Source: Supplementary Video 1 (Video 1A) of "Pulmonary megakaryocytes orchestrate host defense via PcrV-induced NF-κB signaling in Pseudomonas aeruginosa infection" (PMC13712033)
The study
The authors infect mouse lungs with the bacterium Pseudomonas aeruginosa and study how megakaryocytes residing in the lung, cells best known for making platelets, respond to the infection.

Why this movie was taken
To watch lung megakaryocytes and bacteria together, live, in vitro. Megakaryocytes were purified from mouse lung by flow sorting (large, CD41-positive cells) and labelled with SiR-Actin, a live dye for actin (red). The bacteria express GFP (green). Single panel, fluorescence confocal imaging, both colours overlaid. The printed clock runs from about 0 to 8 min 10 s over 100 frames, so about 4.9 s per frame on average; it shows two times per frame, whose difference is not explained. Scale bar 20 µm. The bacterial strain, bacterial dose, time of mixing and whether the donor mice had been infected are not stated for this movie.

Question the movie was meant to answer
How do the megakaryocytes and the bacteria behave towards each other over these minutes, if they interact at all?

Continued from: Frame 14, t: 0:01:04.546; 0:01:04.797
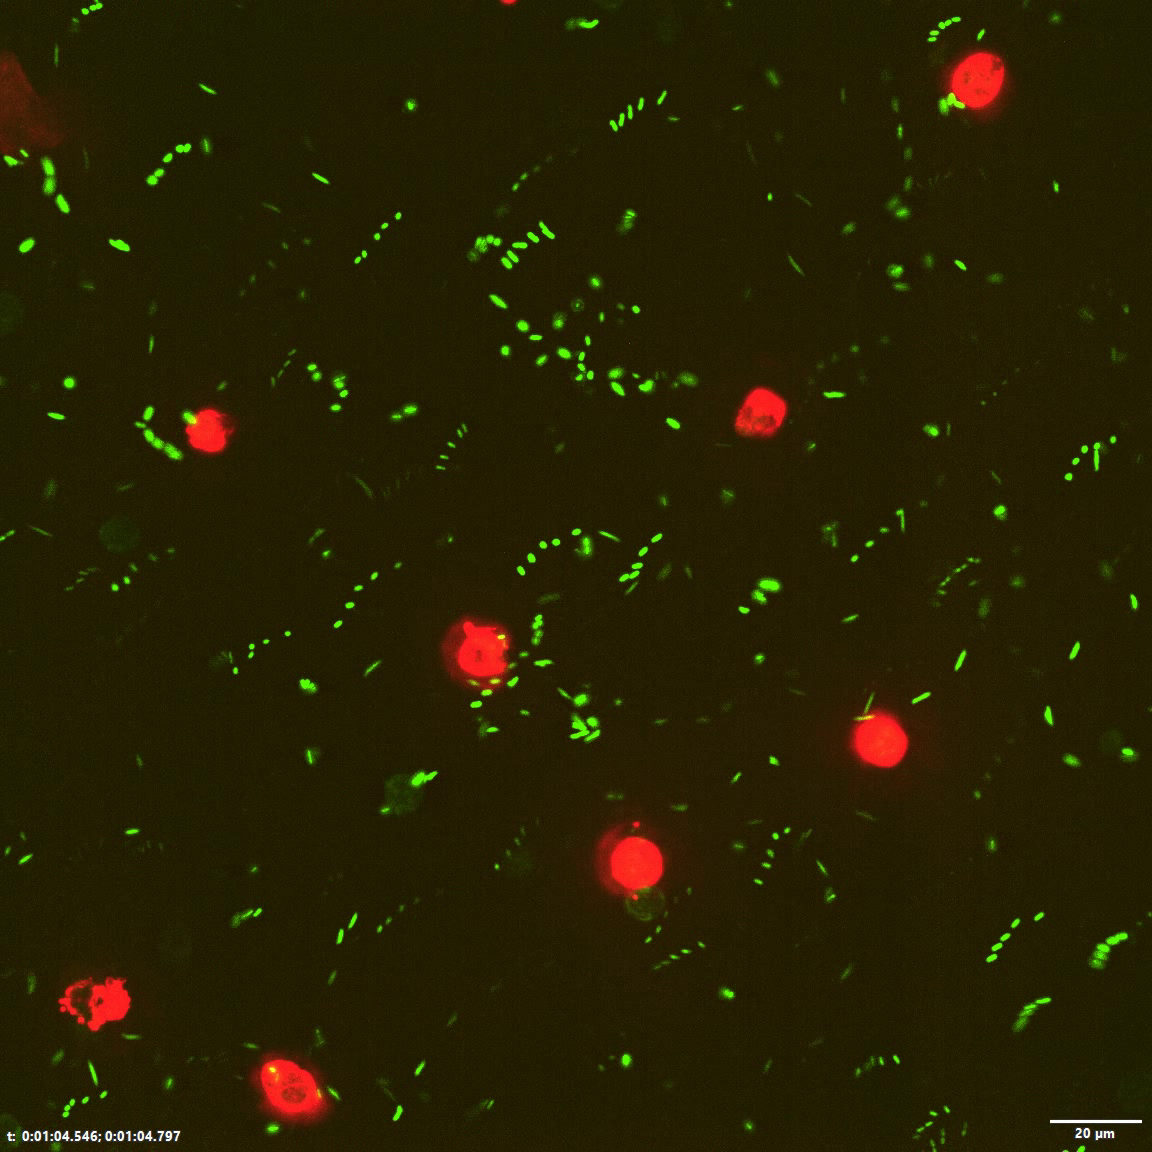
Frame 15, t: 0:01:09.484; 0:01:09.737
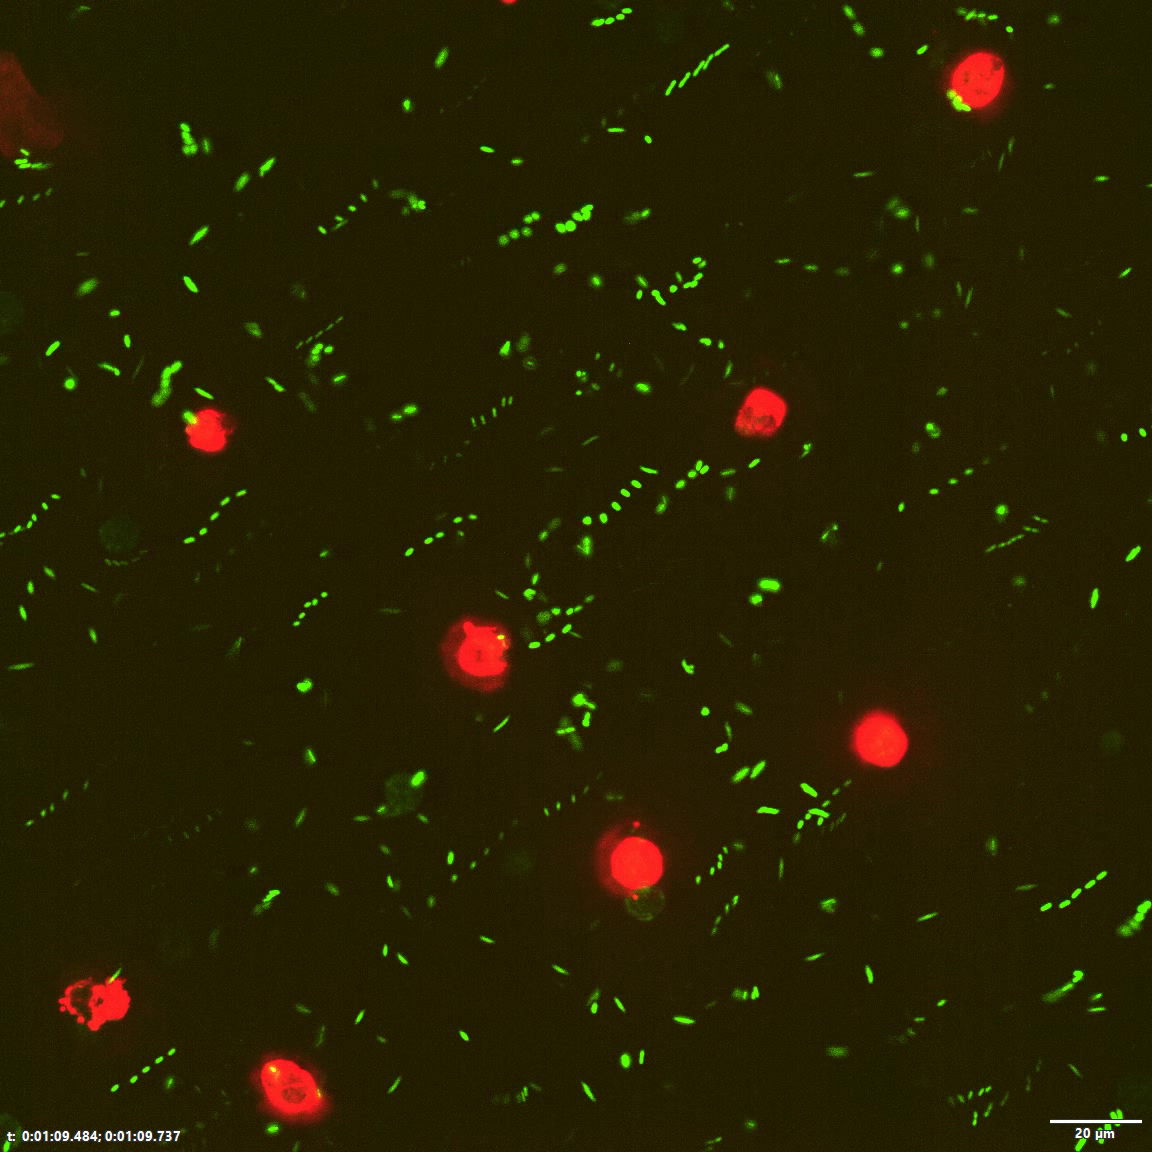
The upper-right megakaryocyte may now be gaining a lasting contact. The small group of bacteria at its lower-left edge is still there after 5 s and sits closer in, with part of its GFP overlapping the SiR-Actin rim. Rods there could be attaching and reorienting, or some could have left while others stayed. Overlap in one optical view does not show entry, and the actin rim forms no evident cup around them.

The medium is plainly carrying bacteria past the cells: strings across the field now slant in parallel, and the loose rods shift together by about 5-8 µm in 5 s. Other contacts broke in this traffic. The rods at the top of the rightmost lower megakaryocyte and those beneath the central one are gone. The left cell keeps its upper-edge bacterium, now for about 55 s, while the string outside it has been replaced by other rods. A rod newly touches the ragged cell, whose beaded border looks unchanged.

The dense group away from the cells has largely dispersed, so it was mostly a transient crowd and weaker evidence against attraction than I suggested.

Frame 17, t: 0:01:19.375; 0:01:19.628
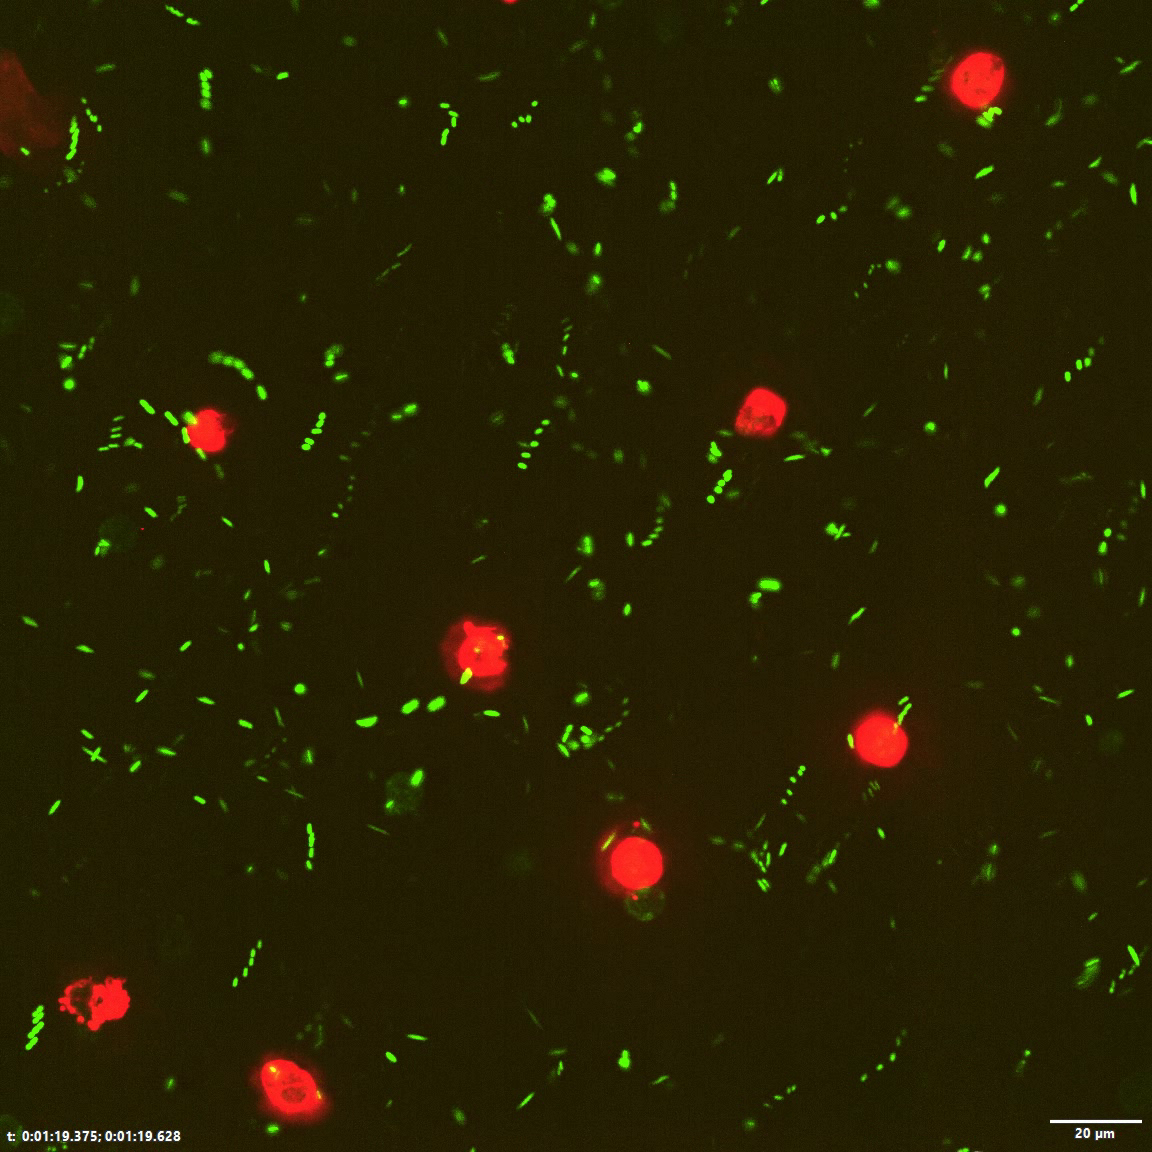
The bacteria meet several megakaryocytes almost at once, and the shared drift probably accounts for many of these meetings, with swimming adding to them. By 79 s new rods touch the lower edge of the central cell, two sides of the rightmost lower cell and the dim rim of the cell below centre, all absent or clear of these sites 5 s before. A spaced row of rods leads up to the central cell's new contact, as expected if one rod was caught repeatedly on its way in; it may have struck the cell or be passing above or below it.

The possible lasting contact on the upper-right cell now looks weaker. Its GFP group was at the lower left at 69 s, lies beneath the cell at 74 s and is further round at 79 s. It keeps step with the surface rather than holding one place, so loosely held rods are probably being swept around the cell. The ragged cell's rod has left.

The left cell's upper-edge bacterium has held for about 65 s, with about half its length overlapping actin and fresh visitors beside it. The older spots on the central and bottom cells persist, and SiR-Actin shows no evident cup, so uptake remains unproven.

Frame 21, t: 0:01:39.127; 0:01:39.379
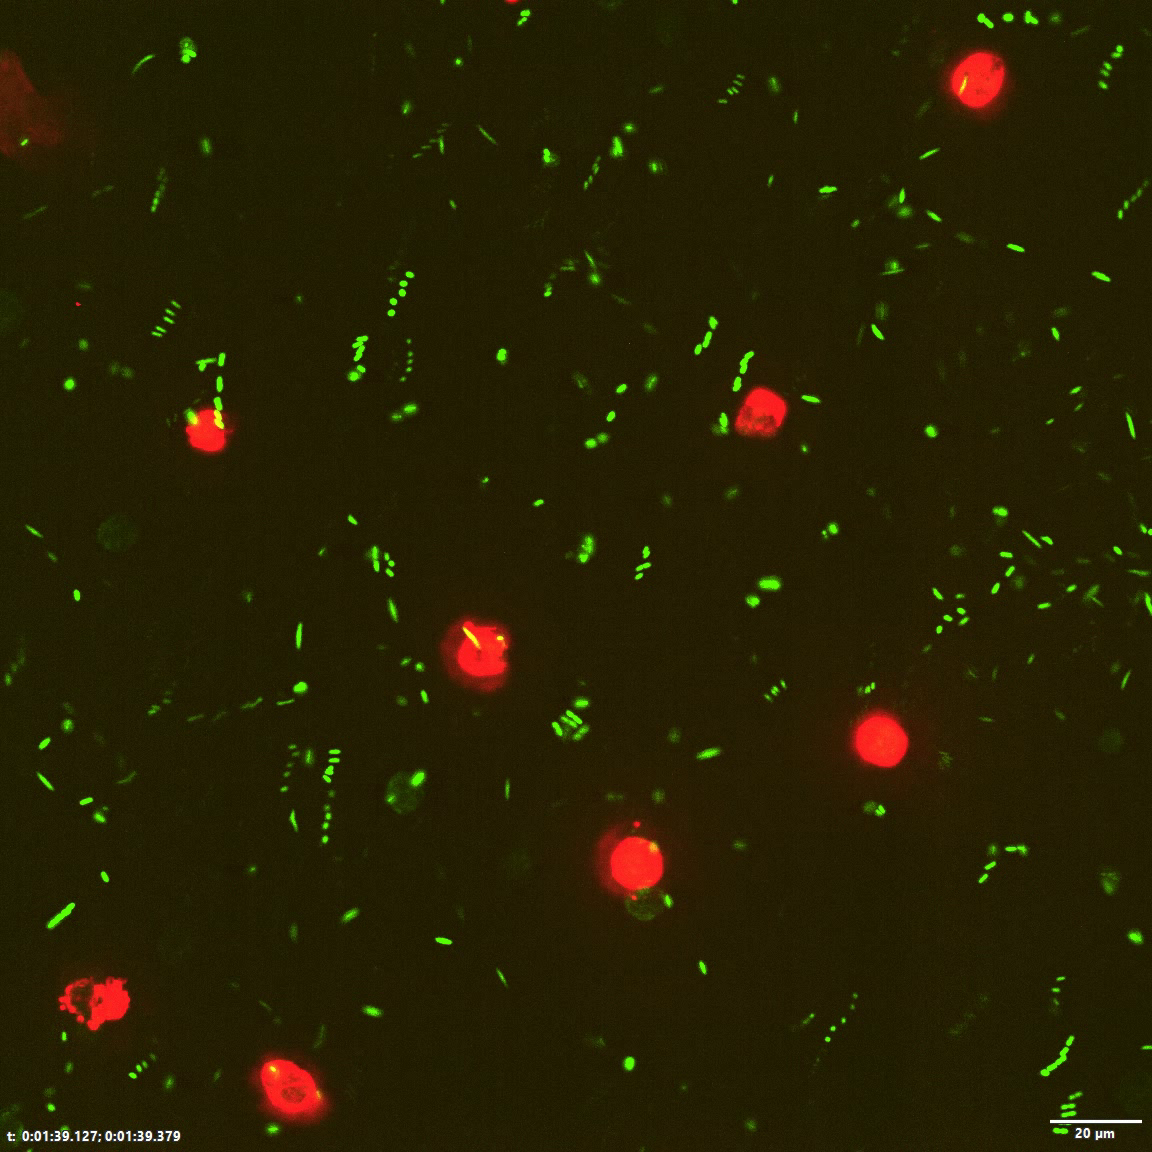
The megakaryocytes still keep very few of the bacteria that reach them. The possible lasting contact on the upper-right cell was temporary: the group slid round the underside to the lower right by about 89 s and had left by 94 s, about 30 s after arriving, and a different rod overlaps the cell's left side at 99 s. The rightmost lower cell shed its visitors within 5 s, and the rimmed cell lost its upper-left rod by 89 s.

The left cell's upper-edge bacterium has now held for about 85 s while neighbours come and go, and it is still settling. Between 79 and 99 s it swings about 20° and its overlap with actin rises to nearly two-thirds. Slow sinking into the surface fits, as in the cup-free phagocytosis described for macrophages (PMC7948798), but so does pivoting about an attached end. A long rod lies across the central cell at 99 s, but it was absent 5 s earlier, too soon for visible engulfment; it is probably on or above the surface. SiR-Actin shows no new cup.

Rods to the lower right of the central cell hold one site while changing arrangement. I called these repeated visits; bacteria tethered to the dish and pivoting now fit better.

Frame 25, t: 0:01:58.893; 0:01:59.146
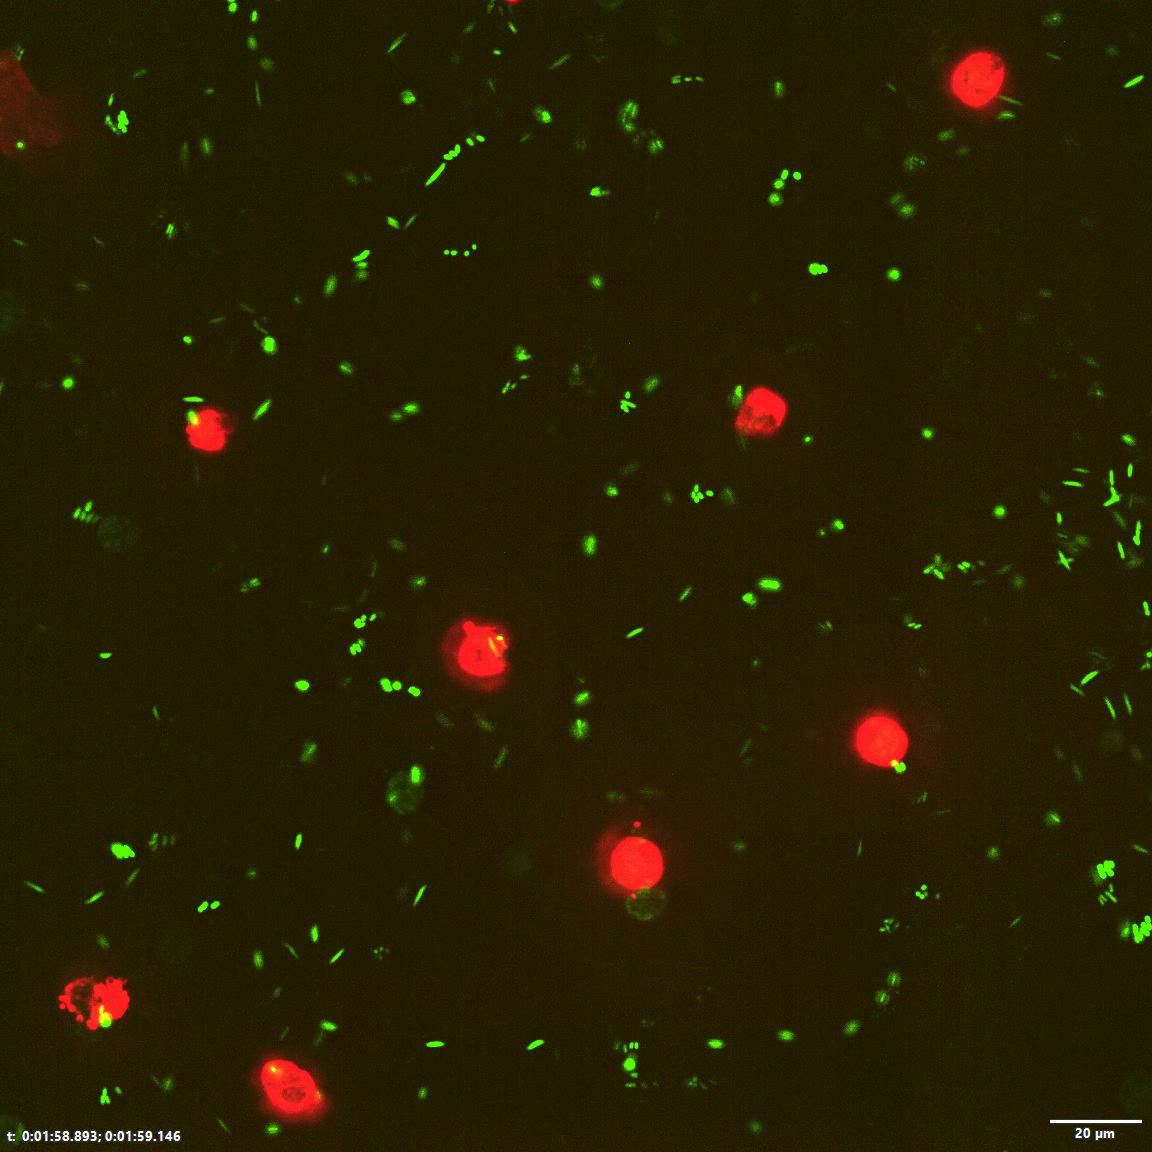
Two contacts now outlast the usual collision. The ragged megakaryocyte, with nothing on its lower border until about 104 s, has GFP there from 109 s through 119 s, changing shape in place, so a rod may be attached and pivoting or others may be joining it. In other work, *Pseudomonas* binds dying and dead cells (PMC5158079), so if this beaded border reflects damage it could be stickier, but 10 s is too brief to tell.

Beside the megakaryocyte right of centre, bacterial GFP stays near its left flank for 20 s and creeps about 7 µm up and inward until it meets the edge. That is far slower than swimming, and it follows the shared drift, so a loosely held or dish-dragged rod is likely; pilus-driven crawling or successive visitors could also explain it.

Elsewhere turnover continues: the central cell's long rod was gone by 104 s, supporting a passing contact, and new rods lie by its notch. The left cell's bacterium has held for about 105 s, and its centre now lies just inside the actin edge, about 1.5 µm further in than at 25 s, with about 70% of it overlapping actin. SiR-Actin shows no clear cup.

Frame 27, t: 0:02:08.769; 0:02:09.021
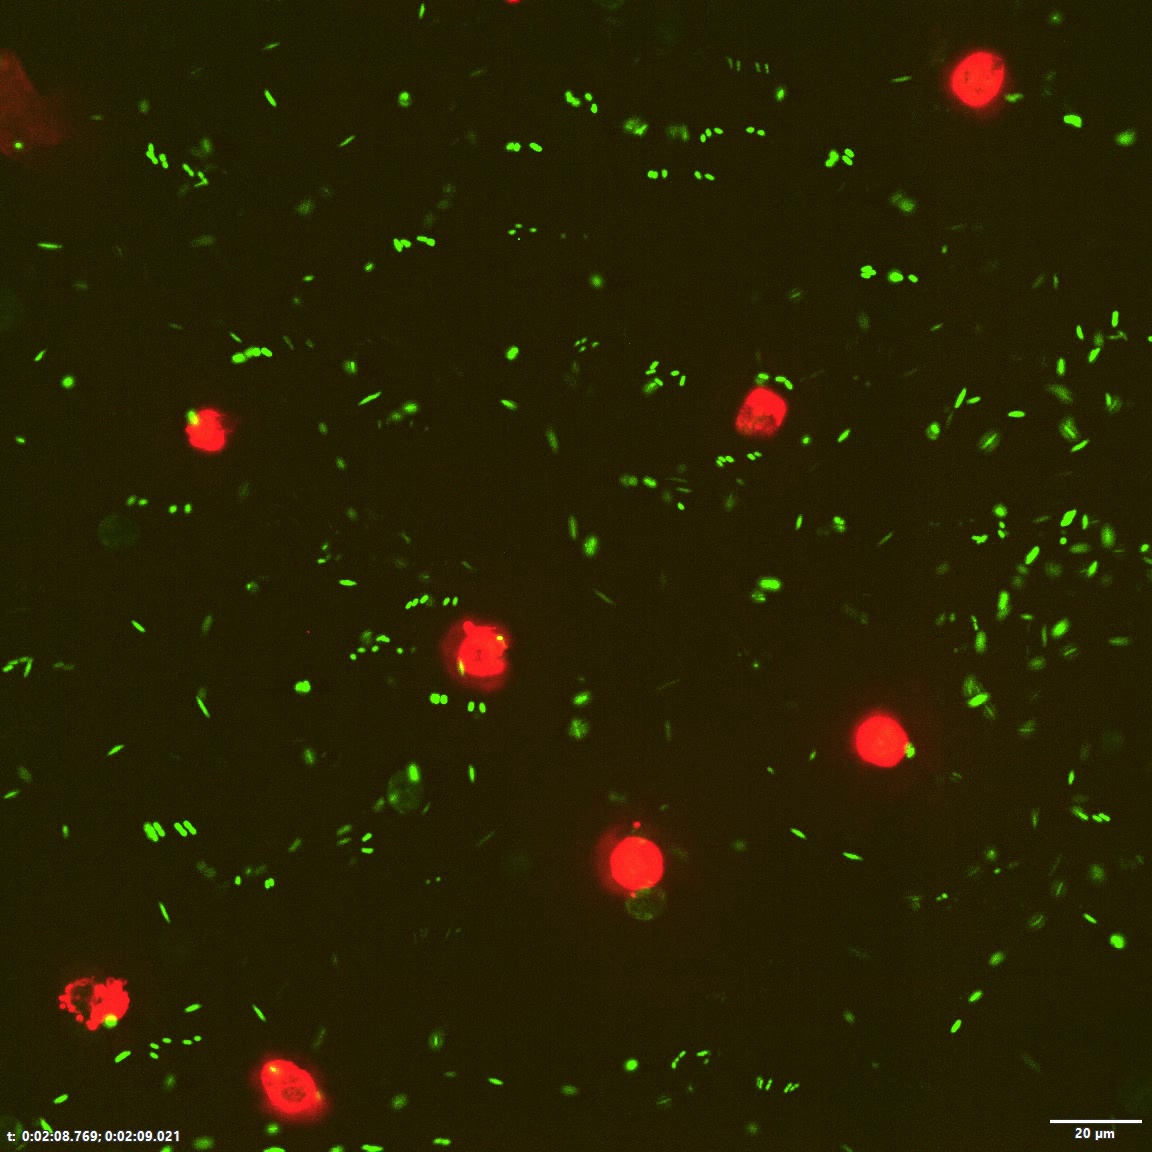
Some drifting bacteria now stay at the megakaryocyte surface without staying in one place. On the cell right of centre, the GFP that had crept up to the left flank is at the upper left by 124 s and over the top by 129 s. On the rightmost lower cell, rods at the lower right shift about 4 µm along the edge to the right side in 10 s. Weakly held rods pushed round the curved surface by the moving liquid would fit best, but successive visitors cannot be excluded.

The ragged cell's GFP has now held for about 20 s and become compact, which strengthens the case for attachment; a rod tilting end-on would look the same as one shortening by entry. The left cell's bacterium persists at about 115 s, while the rod beside it left.

Bacteria are also denser in the open medium at the right, centred on no megakaryocyte, so this does not indicate recruitment. SiR-Actin still shows no clear cup.

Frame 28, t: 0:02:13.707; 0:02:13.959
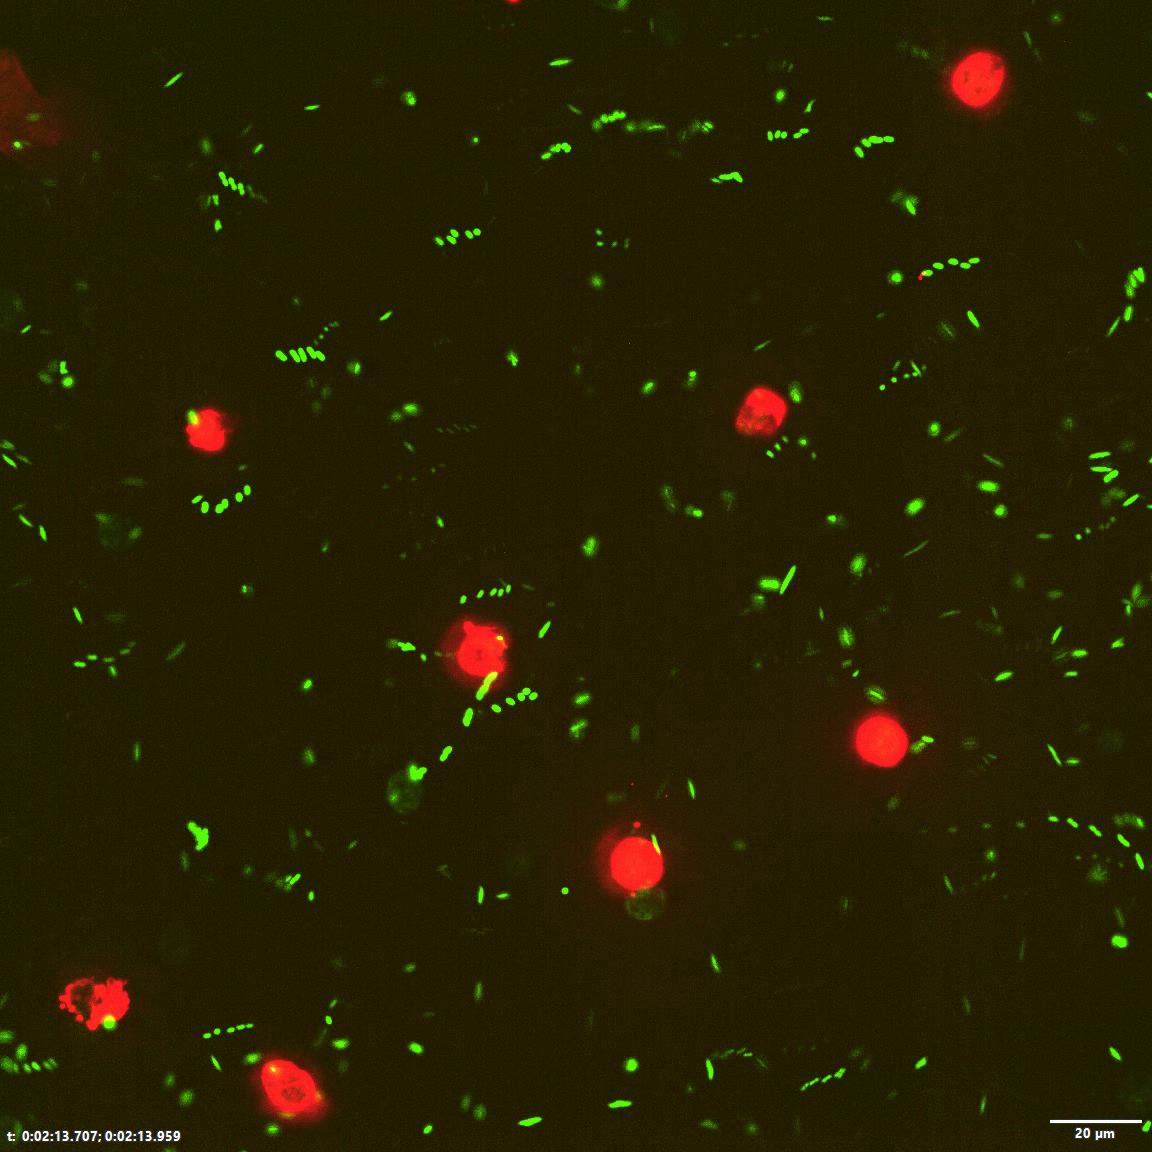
The drift that delivers bacteria to the megakaryocytes has quickened and swung sideways. At least eight strings of rods across the field advanced together by about 10 µm in 5 s, each starting near where it had ended, against a few µm per image just before. Many of these rods are therefore carried at about 2 µm/s rather than swimming. True swimmers probably remain, such as the rods spaced about 8 µm apart, roughly three times wider, on an oblique path between the pale round body and the central cell's lower edge.

Drift also helps explain the travelling contacts. On the cell right of centre, GFP has passed from the top to the upper right, and on the rightmost lower cell it now sits just off the downstream side, so weakly held rods may be swept around and released.

The left cell's bacterium (about 120 s) and the ragged cell's GFP (about 25 s) stay put against this drift, strengthening the case for adhesion. SiR-Actin shows no clear cup.

